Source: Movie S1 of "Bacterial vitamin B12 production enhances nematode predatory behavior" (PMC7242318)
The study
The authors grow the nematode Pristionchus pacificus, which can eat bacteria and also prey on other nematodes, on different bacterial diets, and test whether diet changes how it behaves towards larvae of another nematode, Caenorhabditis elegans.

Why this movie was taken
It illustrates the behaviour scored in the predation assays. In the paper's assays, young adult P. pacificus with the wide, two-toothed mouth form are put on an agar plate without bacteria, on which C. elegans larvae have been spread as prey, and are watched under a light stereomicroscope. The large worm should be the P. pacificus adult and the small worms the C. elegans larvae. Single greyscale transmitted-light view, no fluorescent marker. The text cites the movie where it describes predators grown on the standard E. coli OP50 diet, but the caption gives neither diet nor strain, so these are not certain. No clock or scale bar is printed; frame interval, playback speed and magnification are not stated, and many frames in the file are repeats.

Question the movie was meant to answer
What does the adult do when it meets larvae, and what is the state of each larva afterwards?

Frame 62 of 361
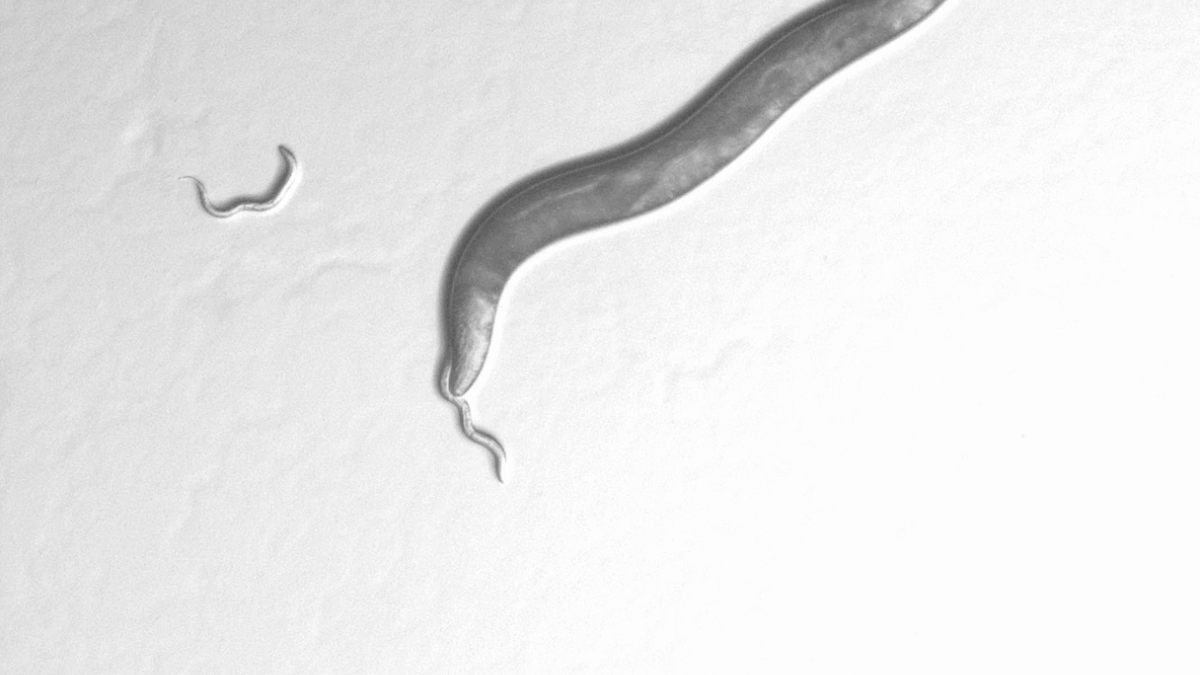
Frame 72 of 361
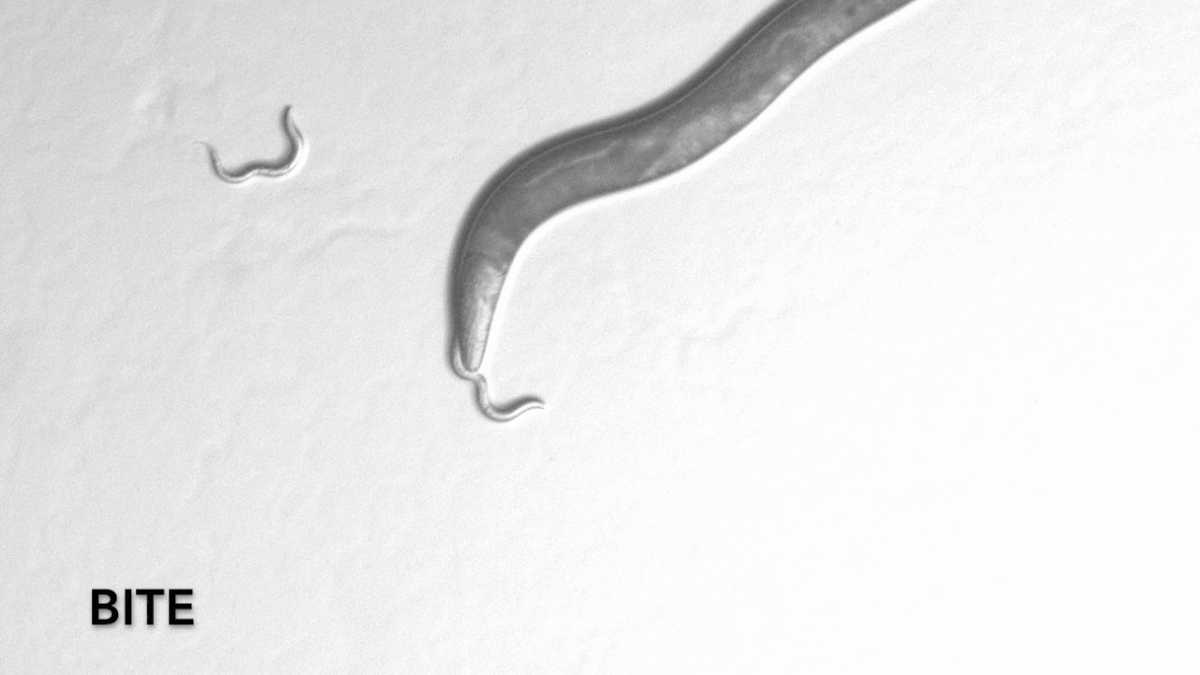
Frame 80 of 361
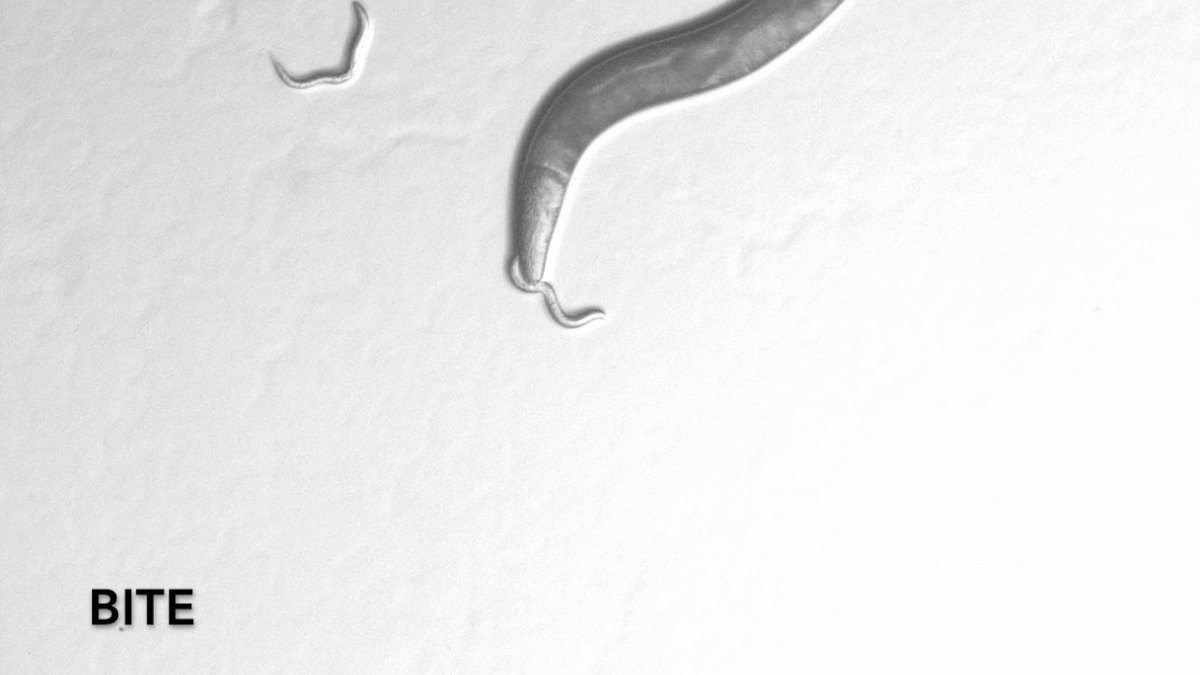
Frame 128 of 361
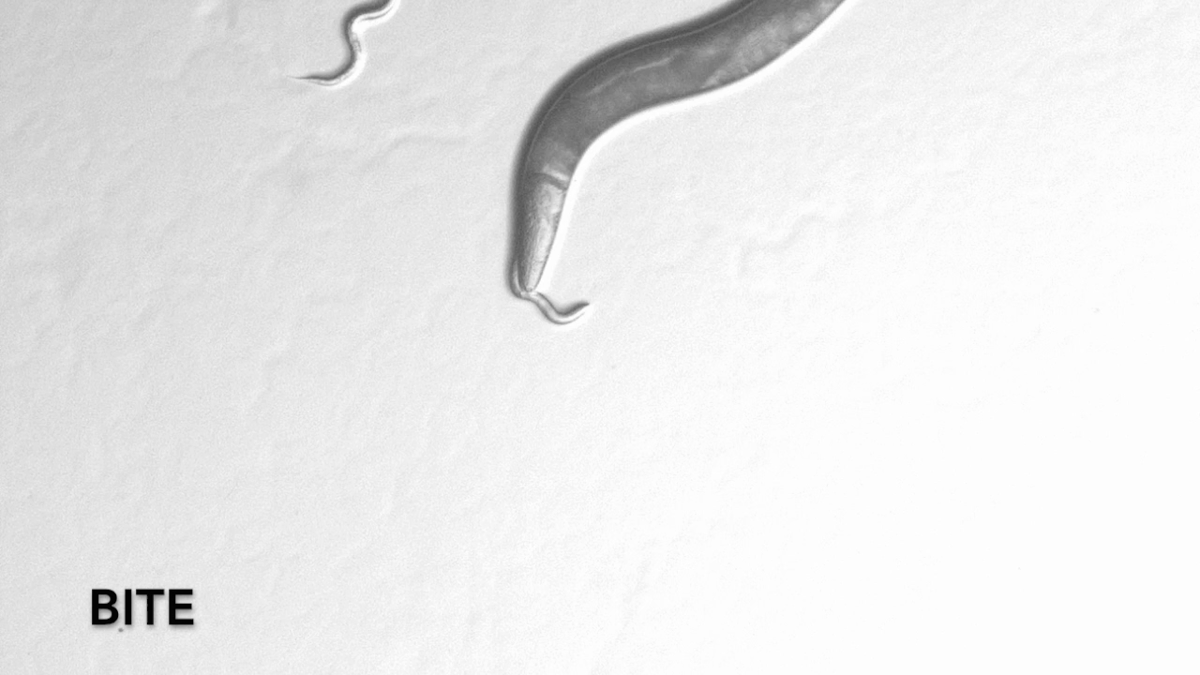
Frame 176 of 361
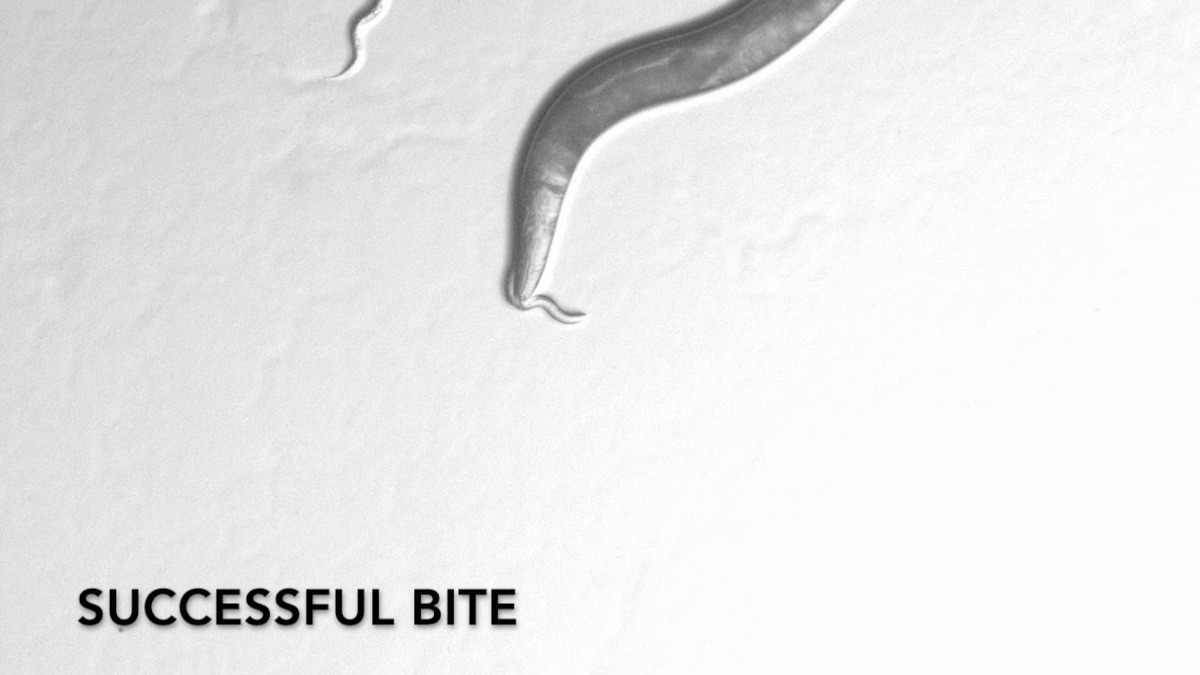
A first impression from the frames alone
The bite does not immobilise the prey at once: the larva reverses its bends for a long time, then quiets while still held. Seen: after the BITE label the larva's free part hooks, swings to an opposite bend and hooks again (about 72-128), while the predator's nose is nearly fixed. From about 134 to 196 it relaxes into a shallow wave and barely changes. Established: a nematode bends its muscles against internal pressure, so a leak or damage to nerve or muscle can weaken it. Inference: disabling may be cumulative, either from repeated tooth strokes or from a slow loss of pressure, rather than from one piercing event. If so, a scored bite and the effective bite are separate steps that diet could shift independently. Fatigue or firmer pinning could look the same.

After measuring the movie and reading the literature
Bitten worm larva struggles before going quiet
In the one bite filmed, a larva held in a predatory worm's jaws keeps swinging its free end for many images after the grab and then mostly stops, but an untouched larva nearby slows over the same stretch, so the movie cannot show that the bite caused the quieting.

First, the limits. This is one bite on one larva in one movie, with no clock. The tests that the interpretation needs (stroke counts, time of breach, repeats, a larva pinned without piercing) cannot be run, and the one control available came out against it: an untouched larva slows over the same stretch.

What is seen is partly as the reader wrote. A new image comes only every six file frames. The predator's nose meets the larva at frame 44, on its thin tail side, before the BITE label. The free end, probably the head side, then swings hard: its distal bend goes +14, +64, +13, +81, -25, 0, -82 degrees over frames 68-104, beyond a 4-9 degree tracing uncertainty. Being gripped does not stop this larva. Because the free length shrinks by about a quarter at 98-104, I repeated the measurement on the last 45 px only: shape change per image still falls from a median of 31 degrees (80-98) to 7.5 (104-122) and 6.0 (128-188). The quieting is real, but it starts nearer 104 than 134 and is not complete; jumps at 158-164 and 194-200 come with swings of the predator's head, which is not as fixed as described.

Against a bite-specific cause: the untouched larva's normalised movement also halves, 0.42 to 0.22, against 0.71 to 0.34 for the bitten one, and two tighter crops agree, although it is leaving the frame. Before contact only the bitten larva's head end moved, and Methods say dying larvae are sometimes re-bitten. For it: the larva ends motionless and about 30% shorter.

The paper already separates restraint from rupture, and its overlay changes from BITE to SUCCESSFUL BITE just after the quieting. Fig 1d counts both; by eye about half of bites succeed on either diet, which gives no support to diet moving the steps independently. Related work also treats bite and kill as separable and ties killing to coordinated tooth strokes. Figs 1-4 were viewed; the plot of S2C could not be opened. The original assay papers were not found, so a movement trace may already exist.

My commitment: 0.55 that damage during the hold contributes to the quieting, 0.2 that it is cumulative. All that is left as new is an uncontrolled movement trace for one larva. This is an ordinary illustration of the authors' scoring scheme.

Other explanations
1. One late effective piercing after a non-penetrating grip (about 0.35, overlapping the best reading). For: two separate labels and a fast fall in shape change around 104. Against: nothing here; sampling cannot separate it from gradual loss.
2. Shorter free segment or firmer pinning (about 0.1 as main cause). For: length drops about a quarter at 98-104. Against: the fall persists at fixed 45 px, and movement falls further after 122 at unchanged length. Firmer pinning itself is untested.
3. Ordinary pausing, fatigue, or changed playback speed (about 0.25). For: untouched larva slows too, in all 3 crops. Against: the bitten larva is later motionless and short; the predator's head keeps moving. One comparison larva, partly out of frame.
4. Larva already impaired (about 0.15 as contributor). For: only its head end moved in 14-38; Methods mention re-biting of dying larvae. Against: no visible wound; healthy larvae also pause.
5. Repeated frames or drift: rejected.

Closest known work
Nearest: PMC7242318, the source (passages opened): same two-step scoring and the same event, labelled in the movie. What is left as new is only the within-bite movement trace of one larva.
PMC8022940 (passages opened): bite = restriction of movement, kill = rupture, counted separately; ser-5 mutants show fewer kills and feeds. Differs: no prey kinematics.
PMC5677172 (passages opened): repeated tooth movement coordinated with pumping; uncoordinated mutants kill less. Differs: predator side only.
PMC10335835 (passages opened): adult C. elegans show escape responses to putative bites, some without strong injury. Differs: adult prey, mostly P. uniformis.
PMC11974876 (passages opened): biting and feeding as predator states. PMC10721034 (passages opened): no prey-disabling time course in those passages.
Wilecki 2015 and Lightfoot 2016, cited for the assay, were not found by search and not read; they may describe this.

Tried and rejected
Repeat frames and drift as the cause: rejected. Loss of free length as the whole cause: tested on a fixed 45 px, quieting remains. Cropping as the cause of the untouched larva's slowing: tighter crops still show it, though the larva still leaves the frame. Raw pixel change as a measure: confounded by visible area, replaced by a masked ratio. Fluid leak: a faint agar mark at 200-230 may be a body imprint; not counted. Body width or turgor: not measured, the body is only roughly 10 px wide with directional shading.

